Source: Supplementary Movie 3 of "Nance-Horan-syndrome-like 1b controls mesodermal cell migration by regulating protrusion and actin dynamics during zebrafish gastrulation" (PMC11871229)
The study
The authors study Nhsl1b, a zebrafish relative of NHSL1, which binds the actin-regulating Scar/WAVE complex. They change its level in gastrulating embryos and examine mesodermal cell migration, cell protrusions and actin.

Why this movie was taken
It belongs to the description of where the protein sits in the cell, done in culture because fine detail is easier to see there than in the embryo. Zebrafish embryos were injected with mRNAs for Nhsl1b-mNeongreen (tagged Nhsl1b, green) and Lifeact-mCherry (F-actin, magenta), and treated to give the cells mesodermal identity (acvr1ba* mRNA plus Sox32 morpholino). Cells were dissected at early gastrulation (60% epiboly) and plated on E-cadherin-coated glass, where some form flat, lamellipodium-like extensions. There is no knockdown of nhsl1b. Left panel: both colours; middle: Nhsl1b-mNeongreen alone; right: unlabelled greyscale view, apparently transmitted light. Confocal, one frame per 1.3 s; printed clock 0 to 13000 msec. Some frames in the file are repeats. Scale bar 5 µm.

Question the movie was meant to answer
Where is Nhsl1b in the cell relative to F-actin, and does its distribution change over time?

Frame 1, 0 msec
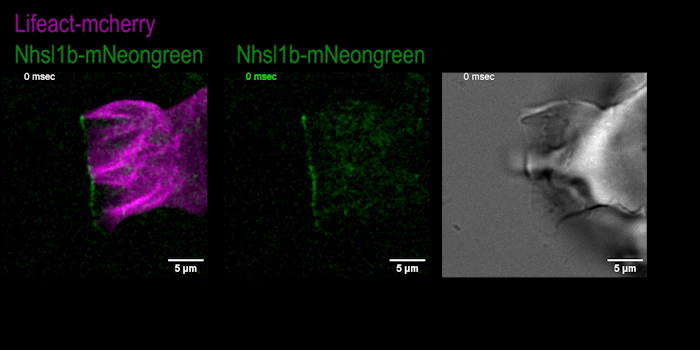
A mesodermal cell has spread a flat lamellipodium, roughly 17 µm wide, onto the E-cadherin-coated glass, with its thicker body behind. In lamellipodia generally, active Rac switches on Scar/WAVE at the front membrane, WAVE activates Arp2/3, and new branched actin pushes the membrane forward while the older network flows rearward. NHSL1, the mammalian relative, binds Scar/WAVE and active Rac and sits at the very edge of lamellipodia (PMC8478917), so the movie asks whether Nhsl1b sits at this assembly site and stays there as the edge moves.

Nhsl1b is already concentrated in a thin, almost continuous line along the very front of the protrusion, faintest between the upper corner and mid-edge. Behind it lies only a weak, speckled signal, probably a cytosolic pool. Lifeact instead marks F-actin bundles fanning from the cell body toward the edge. Behind the lower front it leaves a strip about 2.5 µm deep with almost no signal, yet the Nhsl1b line is strong there, so Nhsl1b is not simply coating F-actin; its place fits the membrane-actin interface where Scar/WAVE acts, though WAVE itself is not labelled. In transmitted light the sheet is thin, with a contrasted ridge at mid-edge that may be a small fold or ruffle. One frame cannot show whether the edge is advancing, pausing or retracting.

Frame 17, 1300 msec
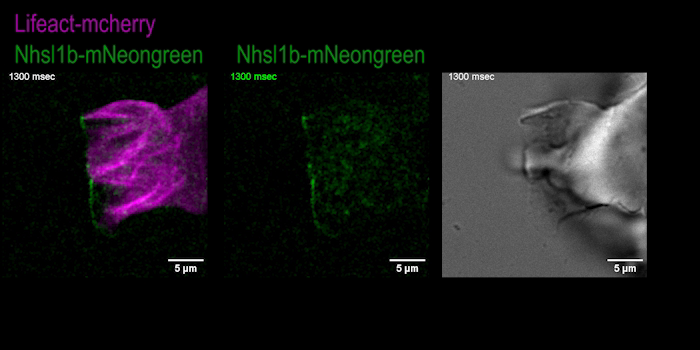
The lamellipodium is pushing its lower front outward, by about 0.1 µm in this step, close to the smallest movement that can be resolved, and Nhsl1b stays on the rim. Probably actin assembly at the membrane is outpacing rearward flow, though neither is measured here.

Along the rim Nhsl1b becomes less even at mid-edge. The continuous line there separates into two accumulations, one at the tip of an F-actin bundle and one where the lower front begins, with a weaker gap between them. Local binding and release, perhaps following Scar/WAVE, could do this, but one step of a dim signal could also be noise. The weak stretch between the upper corner and mid-edge is essentially unchanged. Nhsl1b now also traces a faint curve around the lower corner, so the rim there is either newly occupied or newly in focus.

The lower Nhsl1b line lies ahead of the strip with almost no Lifeact, and the nearest bundles end well behind it. This strengthens the case that most Nhsl1b follows the membrane, with extra protein where a bundle reaches the edge. In transmitted light, folds behind the edge change shape, so the upper surface is active too.

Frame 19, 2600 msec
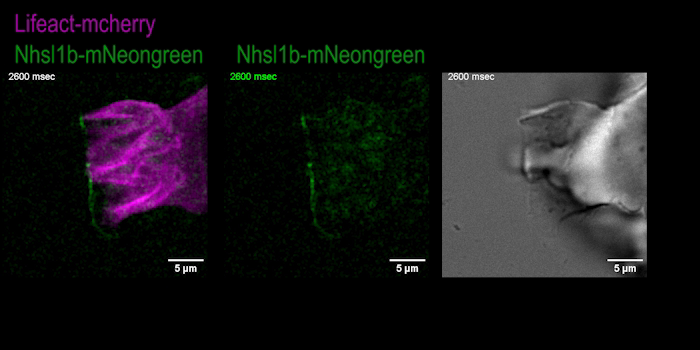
The lamellipodium keeps advancing along its lower front, now about 0.3 µm beyond its starting position, and the Nhsl1b line moves out with it. Staying on a moving rim is what a membrane-bound protein, or one recruited by the assembly machinery, would do; a protein bound to older F-actin would be left behind.

Nhsl1b is strongest in two mid-edge accumulations. The upper one brightens slightly and lies at the tip of an F-actin bundle, where transmitted light shows the fold. Scar/WAVE partners or bundle-tip proteins may cluster there, or folded membrane may simply put more protein into the optical section. The stretch between the upper corner and mid-edge remains faint but has not changed since the start.

Around the lower corner, membrane and F-actin separate further. The Nhsl1b curve now reaches a little farther around the corner, while the Lifeact-marked margin inside it starts to draw back toward the lowest bundle. The thin rim therefore holds its place without F-actin that Lifeact can show, perhaps because the actin left there is sparse or turning over fast.

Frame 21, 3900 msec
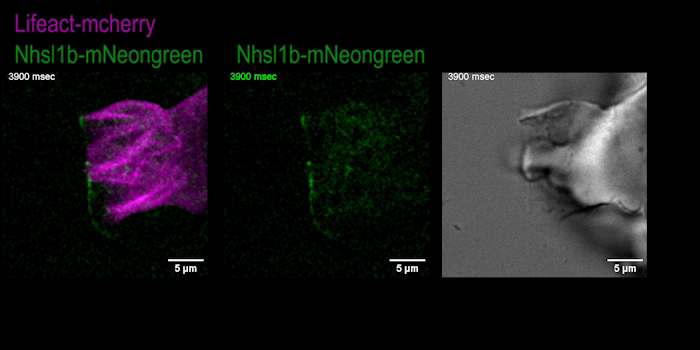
The lower front of the lamellipodium has now advanced about 0.45 µm, still carrying its Nhsl1b line. The advance is uneven: the upper corner has moved barely 0.1 µm, and F-actin between that corner and mid-edge has not moved forward.

Nhsl1b falls below its earlier level in that lagging stretch for the first time, though the signal is weak. It also drops somewhat along the lower half. Part of this is bleaching, since Lifeact and the cell's internal Nhsl1b are both down by about a tenth from the start, but the loss at the front is a little larger, so some release from the membrane or a small focus change probably adds to it.

The upper mid-edge spot has shifted along the rim toward the upper corner by more than half a micrometre since the start. The Lifeact-marked tip beside it shifts with it, so Nhsl1b may be held at the bundle end and carried sideways. F-actin has meanwhile drawn back further from the lower corner, while a faint Nhsl1b line still outlines the membrane there. In transmitted light the mid-edge fold looks rounder, consistent with ruffling over the moving bundles.

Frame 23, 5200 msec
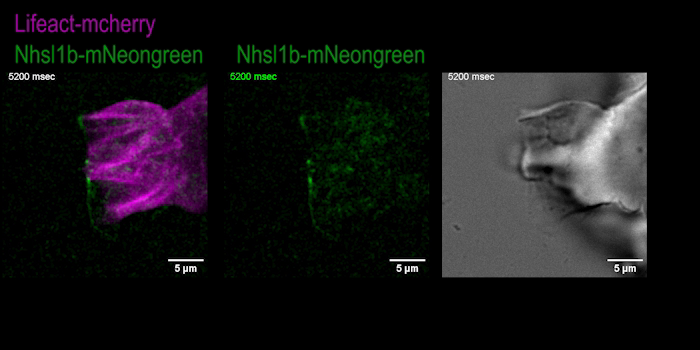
The lamellipodium continues to advance, its lower front now about 0.55 µm ahead of the start, while its F-actin bundles sweep sideways. The middle and lower bundles have moved roughly half a micrometre toward the upper corner, whereas the uppermost bundle and a speck on the glass have not, so this is movement within the actin network, not drift of the whole cell. In other cells, bundles drift along the edge mainly because rearward flow of the surrounding network carries them (PMC7296148); flow itself is not measured here.

The upper Nhsl1b spot keeps travelling along the rim with a Lifeact-marked bundle tip. The lower accumulation brightens where the lower edge of the mid-edge bundles meets the front. Both may therefore be Nhsl1b held at bundle ends, perhaps with Scar/WAVE.

Between the upper corner and mid-edge, Nhsl1b declines again, by more than bleaching alone would give, and this is the stretch that has not advanced. Other bundles reach close to it, so contact with a bundle is not enough to gather Nhsl1b. A slight lift of the membrane out of the optical section remains possible. In transmitted light the lower rim of the mid-edge fold opens as the contours above it rearrange.

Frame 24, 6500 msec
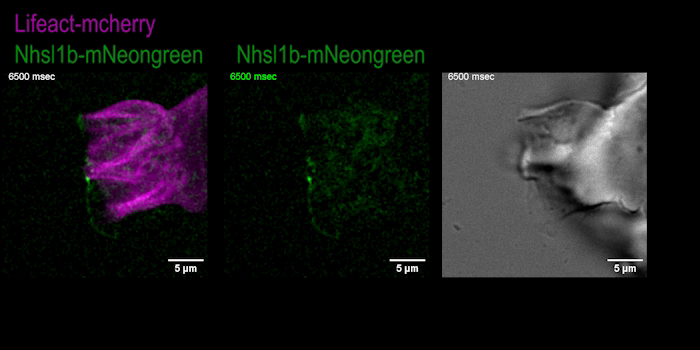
The lower front has advanced about 0.65 µm, and Nhsl1b is now most concentrated in the lower mid-edge accumulation, the brightest point so far. It sits where a Lifeact-marked bundle tip, itself brightening near the edge, meets the membrane, so Nhsl1b and bundled actin appear to build up together there. A shared tip complex with Scar/WAVE or Ena/VASP is one explanation; membrane folded over the bundle end is another.

The upper spot can be followed moving along the rim, roughly a micrometre toward the upper corner since the start, matching its bundle tip. The lower accumulation moves the same way more slowly. This makes random flicker a poor explanation for either.

The line below mid-edge becomes thinner and more broken, falling faster than bleaching predicts, although that membrane still advances. Protrusion therefore does not need a steady local level of Nhsl1b, unless the loss is a focus effect. Nhsl1b between the upper corner and mid-edge is now down to about half its starting level, and that stretch still lags. Around the lower corner, transmitted light begins to show a faint membrane outline where Nhsl1b draws its curve, with Lifeact well inside it.

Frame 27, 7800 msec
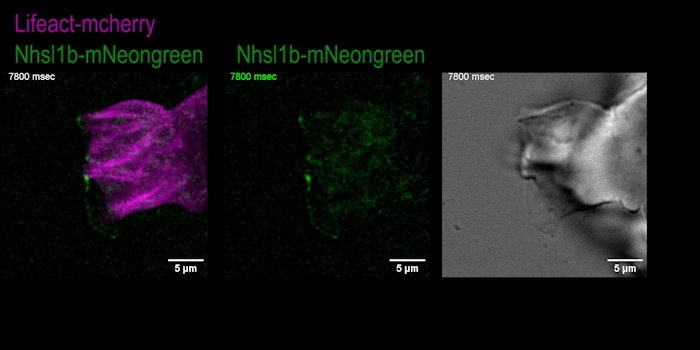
The lamellipodium carries its lower front out to about 0.9 µm beyond the start, but the Nhsl1b line on that front thins to dots and falls to less than half its first intensity. Bleaching explains only a small part, because Lifeact and internal Nhsl1b have lost less than a fifth. Nhsl1b has either partly left this membrane or moved slightly out of focus with it, and advance continues through the change.

The lower mid-edge accumulation remains bright as a short streak at its bundle tip, and Lifeact brightens there again. The upper spot continues its slide toward the upper corner with the neighbouring bundle tip. Enrichment that travels with an actin structure favours real clusters over noise. The upper-corner patch tightens to a spot, and the stretch below it holds little Nhsl1b.

Transmitted light shows a clearer outline around the lower corner, matching the Nhsl1b curve. The protein therefore marks the true rim of a very thin sheet, well beyond the Lifeact-marked F-actin, which has withdrawn about a micrometre from that corner. Small contours in the upper sheet smooth out while the mid-edge fold persists, consistent with continued ruffling.

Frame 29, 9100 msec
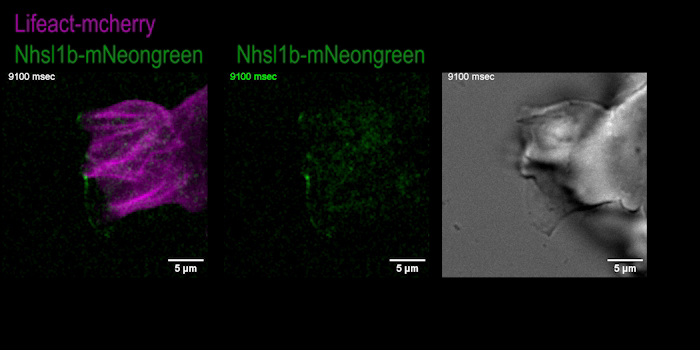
The lower corner of the lamellipodium is being reshaped. In transmitted light its side margin now appears as a sharp line from the cell body to a pointed tip, where only a faint outline was visible before, and the tip has shifted about 0.4 µm toward the front side of the sheet. The side margin is thus probably being drawn in, and thickening or lifting, as the cell pulls against its attachment at the corner. Lifeact shows no matching F-actin cable along it.

Nhsl1b does not gather along most of this side margin; it stays on the outward-facing front and at the tip itself, which fits a preference for the leading membrane. Below mid-edge the thin line begins to strengthen slightly, and that front stands nearly 1 µm beyond its starting position, although this step adds little.

Both mid-edge accumulations continue along the rim toward the upper corner with their bundle tips, the upper one faster, though the lower dims a little. Nhsl1b in the stretch below the upper corner is now barely above background, while the F-actin margin behind it has dipped into a shallow bay. Where Nhsl1b is scarce the edge has not moved out; which causes which remains open.

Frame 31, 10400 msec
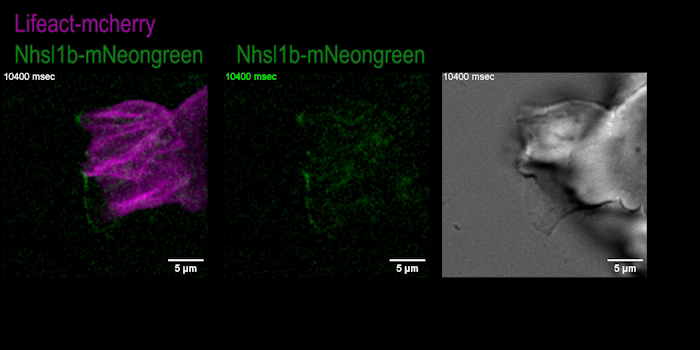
The advance of the lamellipodium slows at mid-edge but continues farther down the front, while Nhsl1b shifts in strength among its sites. The upper-corner patch becomes a little brighter, the lower mid-edge accumulation dims strongly, and the line below it strengthens. One site rising as another falls is hard to explain by bleaching or a uniform focus change, so local exchange with the cytosol, perhaps following Scar/WAVE, is plausible; tilt remains an alternative.

The upper spot, now dim, has slid about 2 µm along the rim since the start, still at its bundle tip. The Lifeact signal at the lower tip stays strong while Nhsl1b there falls, so the two no longer rise and fall together, and Nhsl1b is not fixed to the bundle end in a constant amount.

At the lower corner the pointed tip moves another 0.4 µm toward the front, so the side margin is still being drawn in. The Nhsl1b curve follows the front and then bends inward before reaching the tip, toward the lowest bundle. This may mark a fold or a thicker border inside the thin sheet, but it is seen in one frame only. The stretch above mid-edge remains nearly without Nhsl1b and has not advanced.

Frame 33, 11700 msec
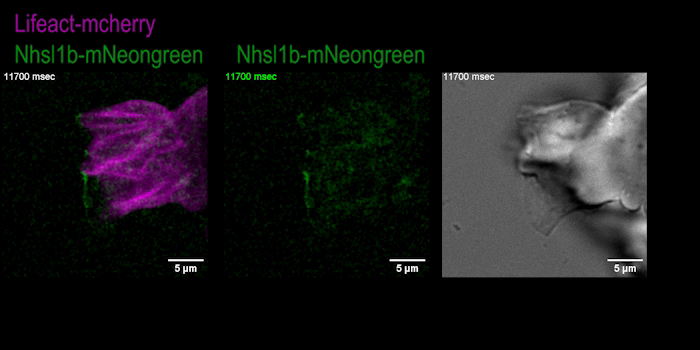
The lamellipodium gains another 0.1 µm along its lower front as Nhsl1b builds up there again. Just below mid-edge the line is brighter and more continuous than at 7800 msec, when it had fallen to dots. A rise against steady bleaching means that more protein has come to this membrane or that the membrane has come back into focus. Recruitment from the cytosol, perhaps with Scar/WAVE, would fit the first.

The curve around the lower corner meanwhile weakens toward background, while transmitted light still shows the tip clearly, shifted only slightly. Nhsl1b can therefore fade at a corner whose membrane is still present. The upper-corner patch also dims. Opposite changes on neighbouring parts of the rim again argue against bleaching alone, though a slight tilt could produce them.

The strengthened line still borders the Lifeact-poor zone, so Nhsl1b gathers there without a visible rise in F-actin. The middle and lower bundles keep drifting toward the upper corner, and the two mid-edge accumulations stay with their tips. The small spot above mid-edge is the travelling upper accumulation; the membrane around it remains poor in Nhsl1b.

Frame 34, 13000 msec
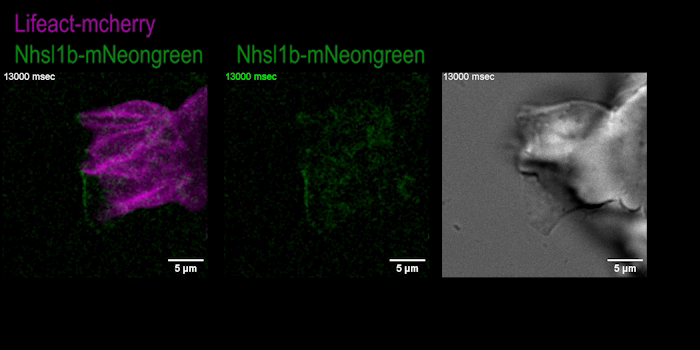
The lamellipodium ends the movie with its lower front about 1.1 µm beyond the start, an average of roughly 0.09 µm/s, and Nhsl1b still on that rim. The upper corner has gained less than half as much, and the F-actin margin in the stretch below it has not advanced, dipping back slightly at its deepest point. That stretch holds about a third of its initial Nhsl1b, far less than bleaching would leave.

Nhsl1b is now spread along the lower membrane front. The line is dimmer just below mid-edge but continues farther down, with faint dots resuming toward the lower corner, so the protein has not left the corner for good. Allowing for bleaching of about a quarter, the lower line has recovered most of what it had lost at 7800 msec.

Over the 13 s the middle and lower F-actin bundles have swept 1 to 1.4 µm toward the upper corner, taking the mid-edge Nhsl1b accumulations with them. Nhsl1b thus remains enriched on an advancing membrane while its local intensity changes. Exchange with the cytosol, perhaps through Scar/WAVE, could explain this, but focus remains possible, and one cell cannot show whether Nhsl1b level follows or drives protrusion.

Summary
In lamellipodia generally, Rac-activated Scar/WAVE recruits Arp2/3 at the front membrane, and branched actin assembly there pushes the edge outward. Nhsl1b occupies this position in a plated mesodermal cell: it forms a thin line at the outer rim, while Lifeact-marked bundles fan through the sheet behind.

The cell advances throughout. Measured against a fixed speck on the glass, the lower front moves out about 1.1 µm in 13 s, near 0.1 µm per step, and Nhsl1b moves with it. The upper corner gains about 0.4 µm, and the F-actin margin between that corner and mid-edge gains nothing. The middle and lower bundles meanwhile sweep 1 to 1.4 µm toward the upper corner.

At 0 msec the Nhsl1b line is nearly continuous. From 1300 msec two accumulations stand out at mid-edge and travel along the rim with bundle tips, the upper at about 0.2 µm/s, the lower at about half that. The lower one peaks at 6500 msec. The lower line falls to less than half by 7800 msec and has largely recovered by 13000 msec. From 9100 msec the tip of the lower corner is drawn about 1 µm toward the front.

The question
The movie answers the location part clearly for this cell: Nhsl1b is enriched at the membrane front, outside most F-actin, with extra protein at some bundle tips but not along bundles (0, 3900 and 6500 msec). The lower line bordering a Lifeact-poor zone shows this best.

It answers the time part partly. Enrichment persists for 13 s and follows the advancing rim, but its distribution changes: accumulations move, the lower line dips and recovers, and the stretch above mid-edge loses about two thirds of its signal (compare 0, 7800 and 13000 msec). Both labels fade by about a quarter, so bleaching explains most of the overall dimming but not these local changes. Exchange with the cytosol or focus could. Scar/WAVE is unlabelled, the front never clearly retracts, and one cell cannot show whether Nhsl1b drives protrusion; mammalian NHSL1 restrains Scar/WAVE-Arp2/3 (PMC8478917), so presence at an advancing edge need not mean promotion.

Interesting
First, the stretch above mid-edge loses Nhsl1b steadily and its Lifeact boundary becomes slightly concave, while the Nhsl1b-rich lower front advances. Local Nhsl1b may mark, or support, productive segments. Yet the lower front also advances while its Nhsl1b dips, so local level does not simply set speed. Confidence is moderate for the pattern, low for cause; a membrane marker with edge-velocity and intensity cross-correlation, then nhsl1b knockdown, would test it.

Second, the Lifeact-poor zone behind the lower Nhsl1b line widens, mainly because the rim outpaces the F-actin boundary. At the corner F-actin also withdraws about 1 µm, and beside mid-edge a bundle moves away sideways. The advancing sheet may hold sparse actin that Lifeact barely reveals. I am sure of the gap, unsure what fills it. Imaging labelled actin and Arp2/3, with speckle tracking of flow, could tell.

Third, the two mid-edge accumulations travel with bundle tips. Rearward flow can carry bundles along an edge (PMC7296148), so Nhsl1b may be tethered to tip complexes with Scar/WAVE or Ena/VASP, or lie in membrane folded over them. I am fairly sure of the shared movement, unsure of the link; co-imaging with those proteins in TIRF, plus FRAP, would help.

